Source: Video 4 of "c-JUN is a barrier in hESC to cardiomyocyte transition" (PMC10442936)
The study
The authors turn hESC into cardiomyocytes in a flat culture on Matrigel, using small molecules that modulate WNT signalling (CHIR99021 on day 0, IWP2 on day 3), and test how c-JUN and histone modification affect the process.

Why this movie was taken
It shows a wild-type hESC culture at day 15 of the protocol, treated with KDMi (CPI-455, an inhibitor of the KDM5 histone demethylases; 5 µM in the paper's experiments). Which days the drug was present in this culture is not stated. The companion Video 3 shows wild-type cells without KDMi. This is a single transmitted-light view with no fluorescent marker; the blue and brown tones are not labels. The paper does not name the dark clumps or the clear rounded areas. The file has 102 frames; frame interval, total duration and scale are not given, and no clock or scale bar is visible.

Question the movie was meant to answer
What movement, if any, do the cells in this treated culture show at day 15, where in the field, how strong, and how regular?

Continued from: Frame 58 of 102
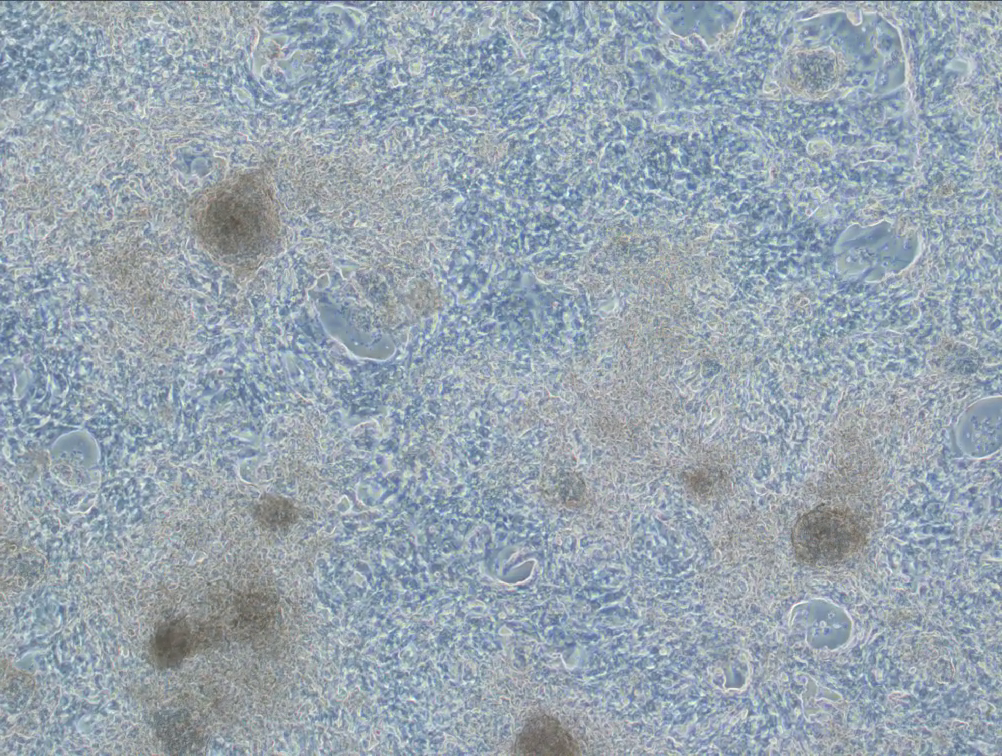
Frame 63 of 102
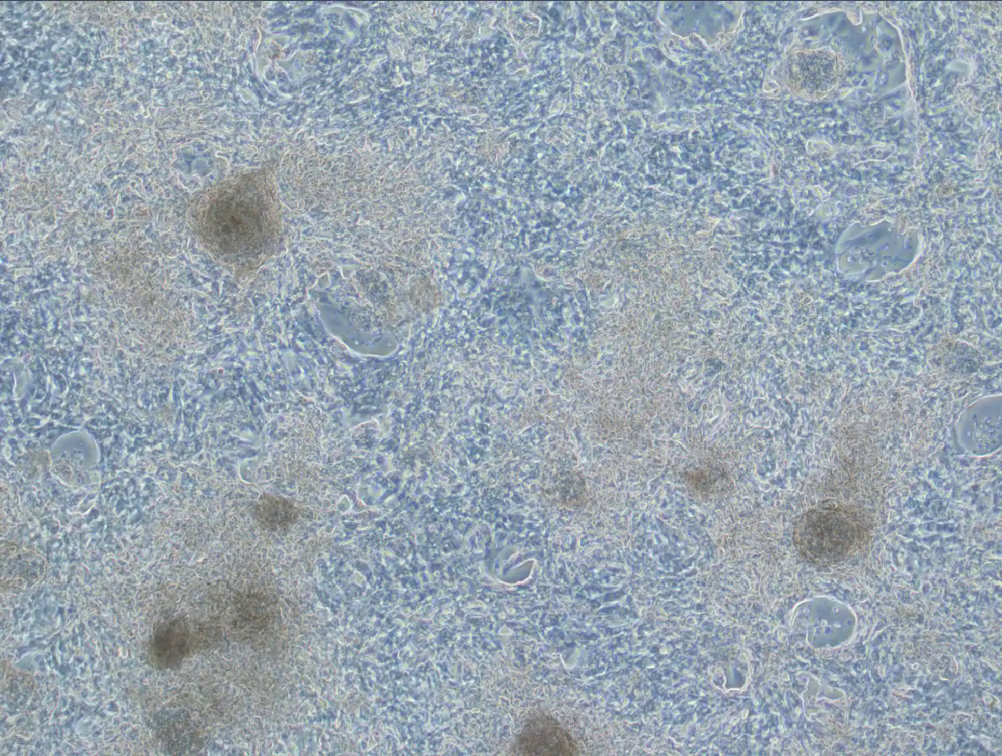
The centre-right patch relaxes by frame 60, and the next beat then pulls the right-hand side up and out. At frame 60 almost every part of the sheet lies at its resting position, the clearest pause of the sequence. The smaller right-hand mound dips at 61. By 62–63 the large mound is outward and high, beyond rest, so frame 63 shows a fresh contraction of other cells and not the end of relaxation.

Two areas are squeezed together at 62, one just right of the upper-left mound and one between the large right-hand mound and the right-edge clear area. Compression then spreads along the top of the sheet at 63. The large mound is probably hauled toward the second area.

The clear area below the large mound is about 2–3% wider than at rest, so the contracting layer stretches this soft structure beyond its relaxed shape. The upper-left mound is drawn toward the centre, and the lower-left mounds are tugged inward slightly at 62.

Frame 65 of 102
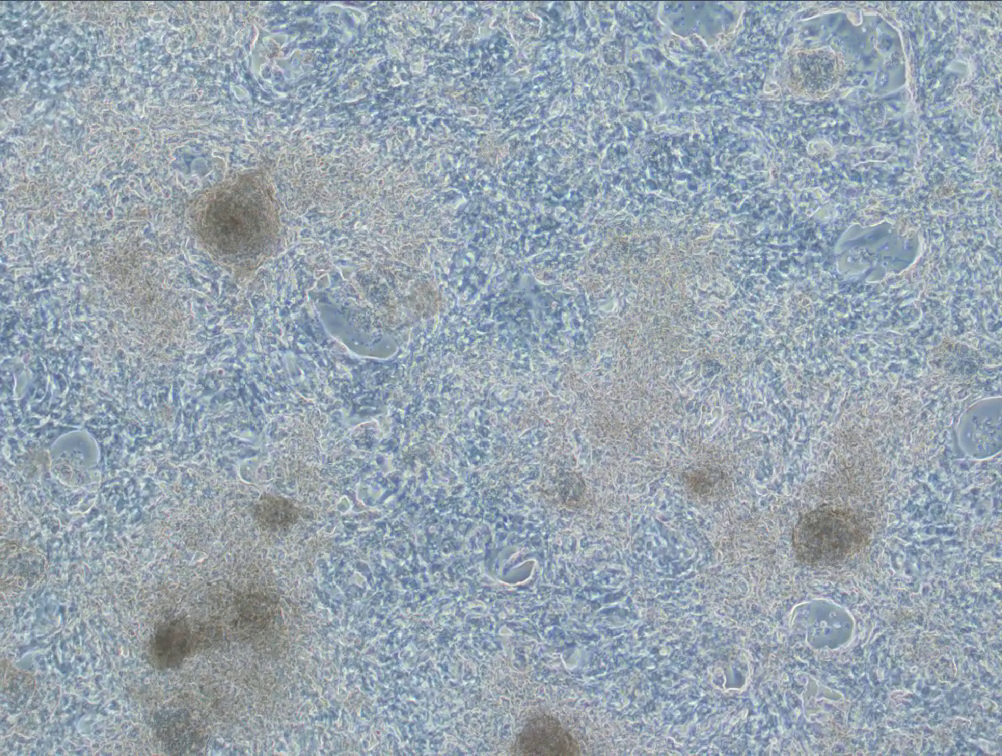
The upper tissue relaxes and the lower cells contract, giving the same mid-sequence beat seen at frame 55. The large right-hand mound is close to rest by 64 and dips slightly below it at 65. The smaller right-hand mound drops further, and the right-edge clear area also descends. Most of the inward travel is therefore release from the pull at 63; only the downward part looks like a new pull.

The lower-left sheet and its mounds are tugged toward the centre at 65, and the lower edge of the sheet is squeezed. The upper-centre tissue moves down as the layer beneath it tightens. The clear area below the large mound returns to its resting width.

The upper-left mound goes back to rest. Its release at the same time as that of the right-hand mound suits the loss of a shared pull. This beat follows those at 35, 45 and 55 by whole ten-frame sequences, so it is a regular part of the rhythm and not an early extra beat.

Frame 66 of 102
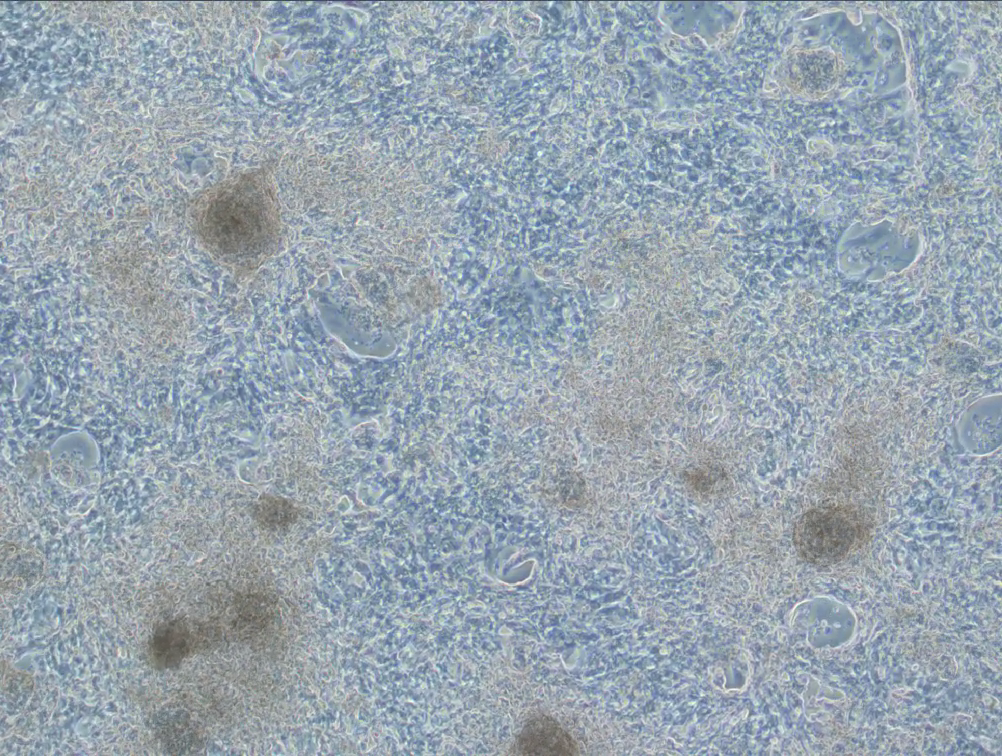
The upper tissue contracts straight after the lower cells, carrying the right-hand side up in one frame step. The large right-hand mound passes from just below rest to outward and high, and the smaller mound and right-edge clear area rise with it. The upper-centre tissue moves further than any mound, by about 7% of the large mound's width. The sheet is squeezed along its top and between the large mound and the right-edge clear area, while the patch above the smaller mound is stretched. This is active pulling, not a simple release.

The upper-left mound is drawn toward the centre and the lower-left mounds slip back outward. The reversal repeats the one from 55 to 56, ten frames earlier. A lower-to-upper order that recurs so exactly suits an impulse travelling through coupled cardiomyocytes from a fixed source, probably low in the field or outside it. The view cannot exclude separate pacemakers locked together.

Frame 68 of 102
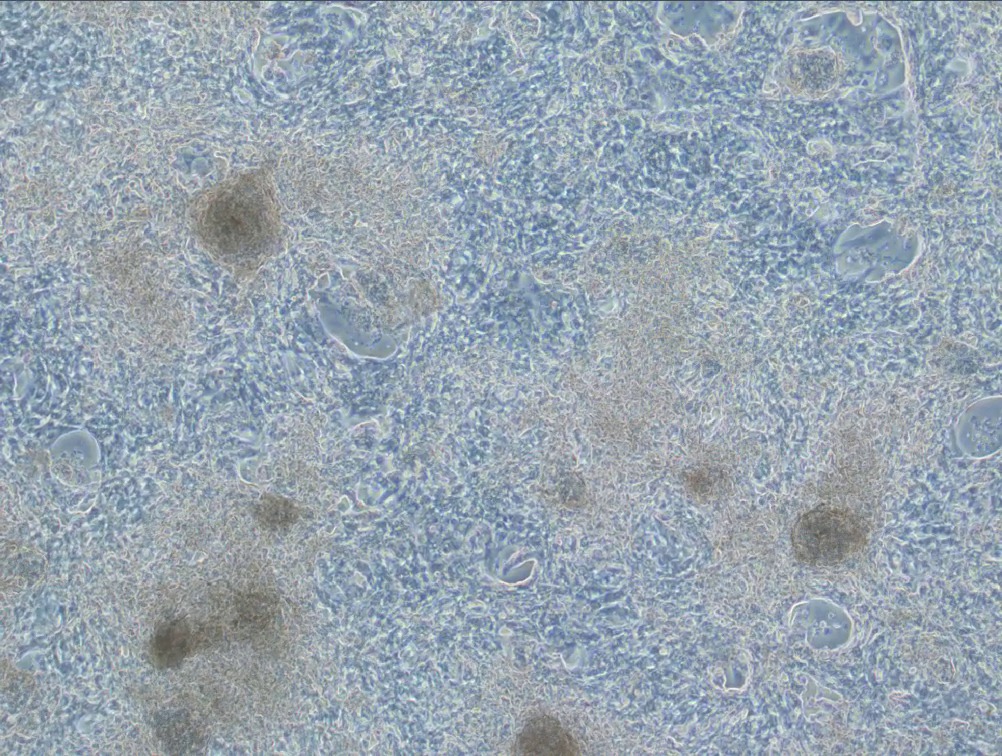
The beat passes from the upper tissue to the centre-right patch, completing the sequence due at 67–68. The large right-hand mound comes most of the way back to rest in the first step and moves inward and slightly down in the second. The upper-centre tissue swings left, and the sheet beside the upper-left mound is squeezed by about 4% of its area at 67. The patch above the smaller right-hand mound goes from stretched to squeezed by 68, which pulls in the large mound and narrows the clear area below it. The upper-left mound is drawn furthest toward the centre at 67 and then eases.

The lower-left sheet is tugged at 62, 65 and 68, so the roughly three-frame rhythm persists there. The uneven movement on the right is therefore probably a different response to each of three regular beats. In human stem-cell-derived cardiac oscillator models, 2:1 and 3:1 locking can arise between pacemakers (PMC12900431); block between regions could look similar here.

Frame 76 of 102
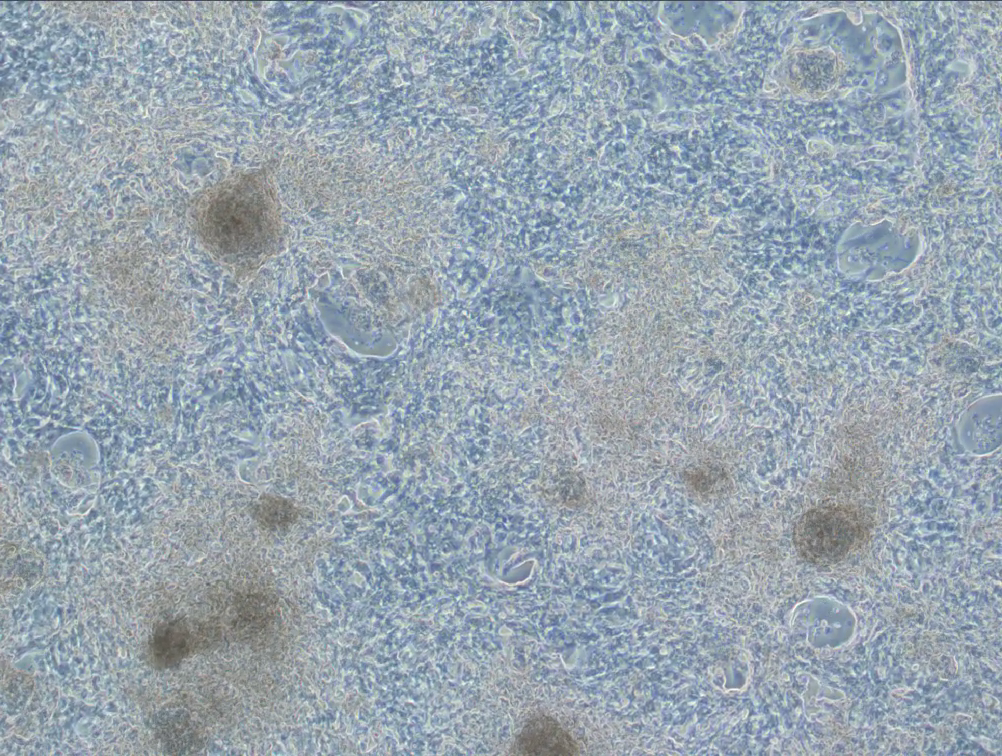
The centre-right patch relaxes almost completely by frame 69, and two further beats follow a pause at about 69–70. The large right-hand mound goes up and out at 71–73, returns and dips slightly at 75, and is up and out again at 76. There is no long quiet phase, and frame 76 is a pulled state in which the clear area below the mound is wider than at rest.

The lower-left sheet is tugged near 72 and 75, keeping its spacing of about 3.3 frames. The area right of the upper-left mound is squeezed near 72 and 76, so it again follows these two beats of the three. The upper-left mound moves toward the centre with each squeeze and away between them.

Release within one to two frames and a short pause before the next beat suit fast calcium clearance. The roughly three-frame rhythm is supported, because a pull does appear at each expected time; only its direction and strength differ on the right.

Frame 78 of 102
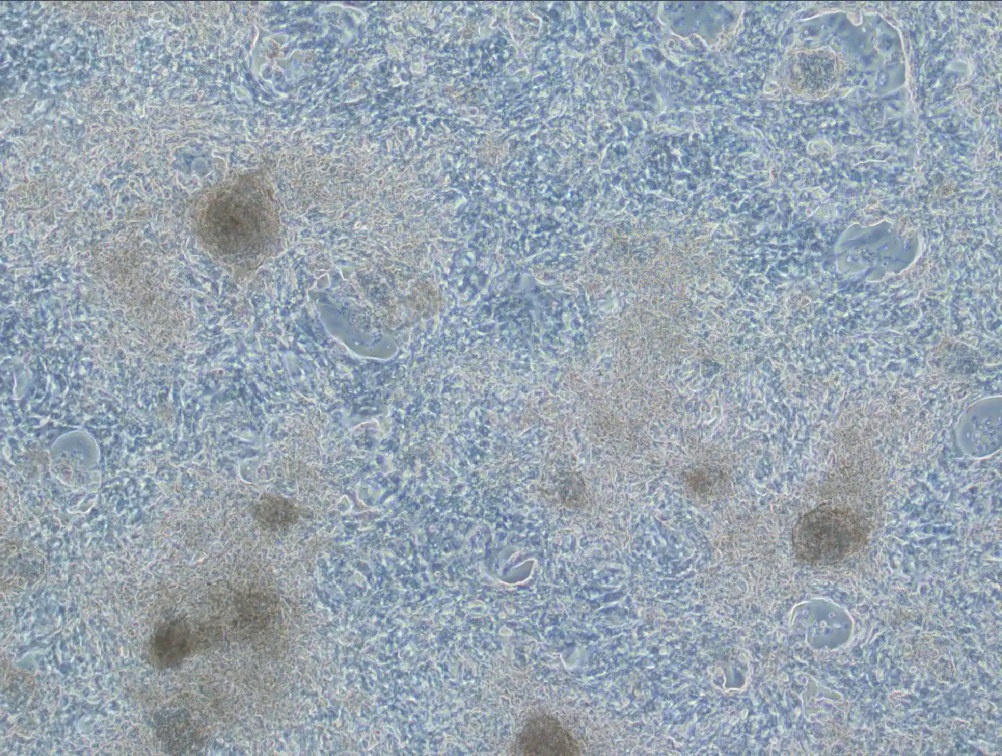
The inward beat arrives when the ten-frame sequence predicts, as the upper tissue lets go. The large right-hand mound makes most of its move in the first step, from outward and high to about rest, and lies inward and slightly down by frame 78. The clear area below it narrows from wider than rest to narrower than rest. The smaller mound drops in the first step and moves inward in the second.

The inward pull is weaker than at 68, and the upper-centre tissue is released without the strong swing to the left seen at 66–68. The upper-left mound also returns to rest in the first step. The squeeze beside it was early and brief this time, so the beat-to-beat order varies somewhat even though the timing holds.

The lower-left sheet is tugged toward the centre at 78. Its regular rhythm, with varying motion elsewhere, suggests that firing is steadier than the route or strength of the response.

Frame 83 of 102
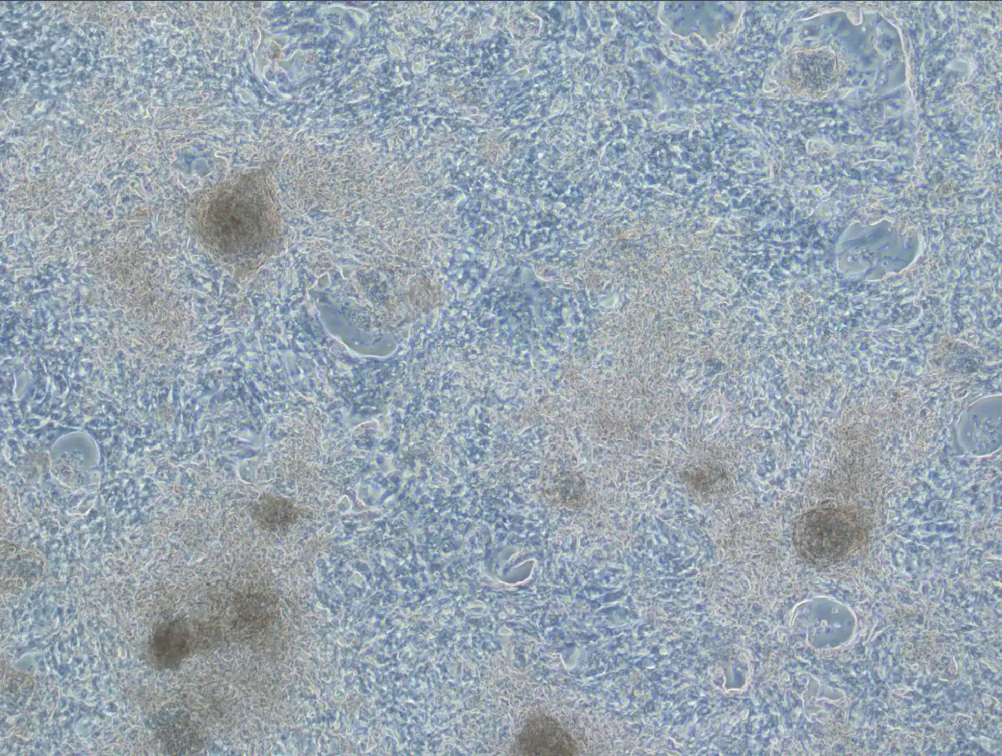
The centre-right patch relaxes by frame 79, the sheet pauses through 80, and the first beat of a new sequence pulls it up and out. The smaller right-hand mound dips at 81 as the large mound begins to move outward. At 82 the large mound is nearly 4% of its width from rest, high and outward, and it is starting to ease by 83. Frame 83 is therefore part of a contraction driven by the upper and right-edge tissue, not the end of the previous release.

The area right of the upper-left mound is squeezed at 82, and the upper-left mound is drawn toward the centre at the same time. The clear area below the large mound is wider than at rest, again showing stretch. The lower-left sheet is tugged at 82 and has slipped back by 83.

The release, pause, dip and upward pull repeat those of 58–63 and 68–73. Calcium clearance and recoil therefore fit within about one or two frames, and the later motion belongs to the next beat.

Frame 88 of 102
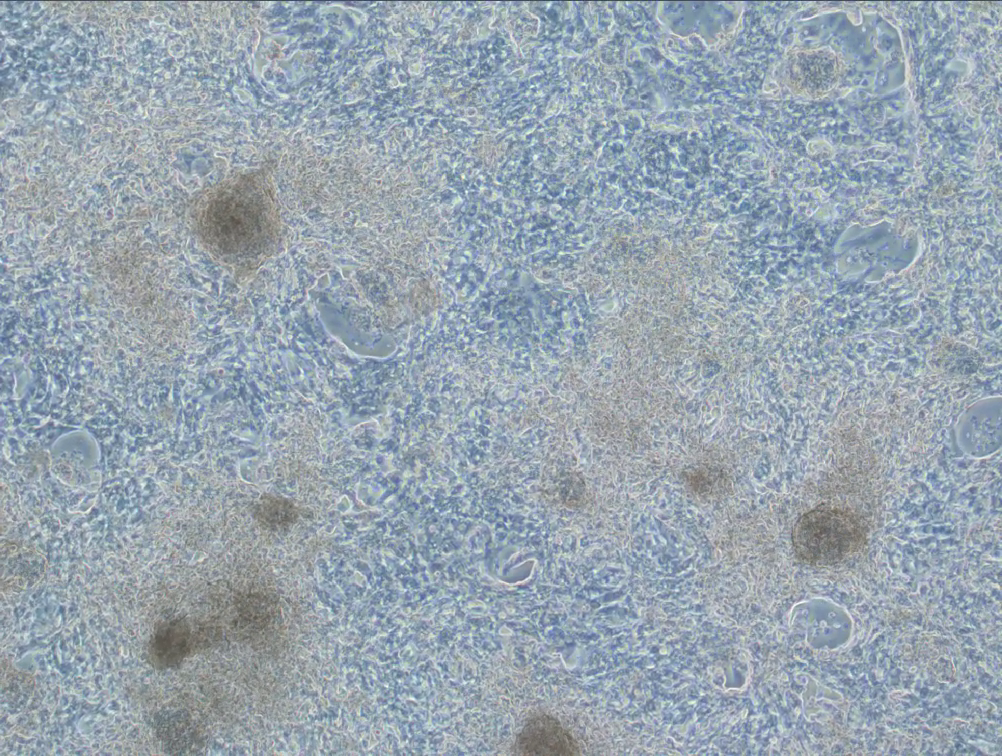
The sheet beats twice more here, and the pull near frame 85 is clear. The large right-hand mound returns to rest and dips inward and down at 84–85 as the sheet below the smaller mound and the lower-left edge tighten. It is carried up and out at 86 and then swings inward by 87–88. The upper-centre tissue rises at 86 and is swept left at 87–88, by up to about 6% of the large mound's width.

The area right of the upper-left mound loses about 4% of its area at 87, and the patch above the smaller right-hand mound is squeezed at 88, narrowing the clear area below the large mound. The upper-left mound goes out to rest at 84–85, toward the centre at 86–87 and begins to return at 88, so its link with the contracting upper tissue remains clear.

The dips at 55, 65, 75 and 85 and the inward beats at 58, 68, 78 and 88 keep the same ten-frame spacing. They are probably successive beats of one rhythm and not occasional extras.

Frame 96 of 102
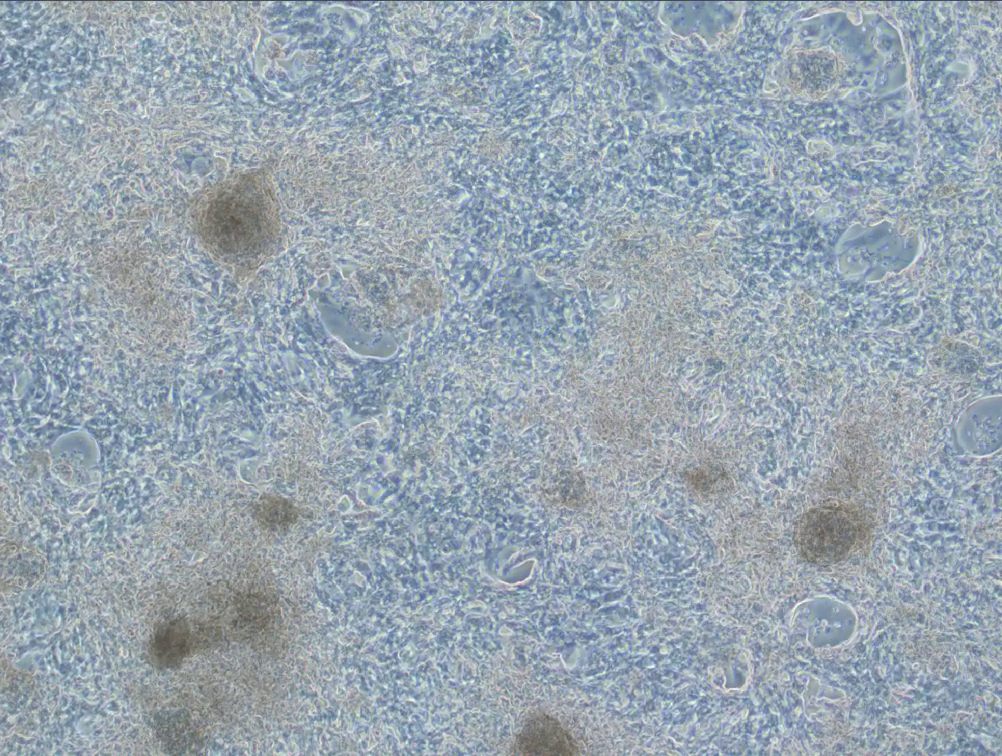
The centre-right patch has released by frame 89, and the next two beats of the sequence follow. The large right-hand mound goes up and out at 91–92, returns and the smaller mound dips at 94–95, and the large mound is up and out again at 96, nearly 4% of its width from rest. The clear area below it is wide at 91–92 and 96 and slightly narrow at 94. Frame 96 is therefore a pulled state, not a resting one.

The upper-left mound is drawn strongly toward the centre at 92–93, returns by 94–95 and moves in again at 96. Its coupling to the upper tissue has not faded. At 96 the upper-centre tissue swings mainly to the right and up, as at 16, so the path of this beat varies from one sequence to another.

The lower-left sheet is tugged near 88, 91 and 95. This steady spacing of about 3.3 frames, while the upper tissue varies, suits a regular pacemaker with variable conduction or strength elsewhere.

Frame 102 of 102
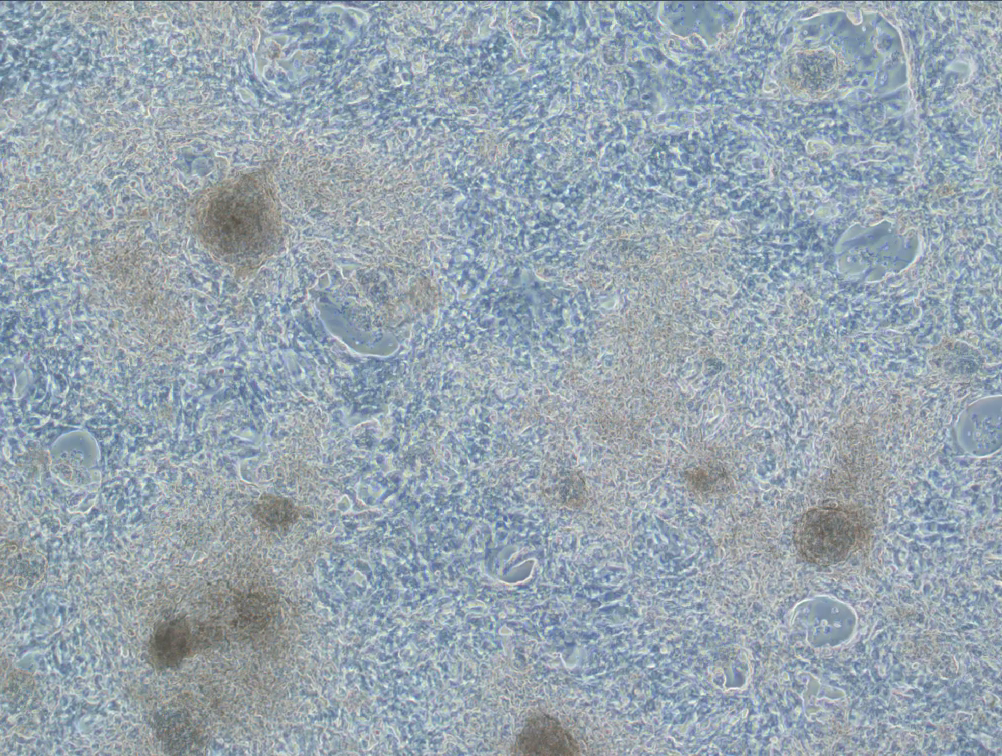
The sheet completes another sequence and is contracting again in the last frame. The large right-hand mound swings inward at 97–98 as the centre-right cells shorten, reaches rest at 99–100, and is carried up and out at 101–102. Frame 102 is close to the position at frame 96 and is a strong pull, not incomplete relaxation. The upper-left mound is drawn toward the centre by the same pull. At frames 99–100 it lies close to its resting position at 10 and 20, so the tissue has not been remodelled or displaced lastingly.

The lower-left sheet is tugged near 98 and 101, which makes about 31 regular tugs in the movie. Coupled cardiomyocytes are the likely source, with different regions responding differently to successive beats.

Overall, most of this treated culture takes part in recurrent contraction. The upper-centre tissue moves most and the lower-left mounds least. This movie alone cannot show whether CPI-455 changed the beating, and the rate in seconds remains unknown.

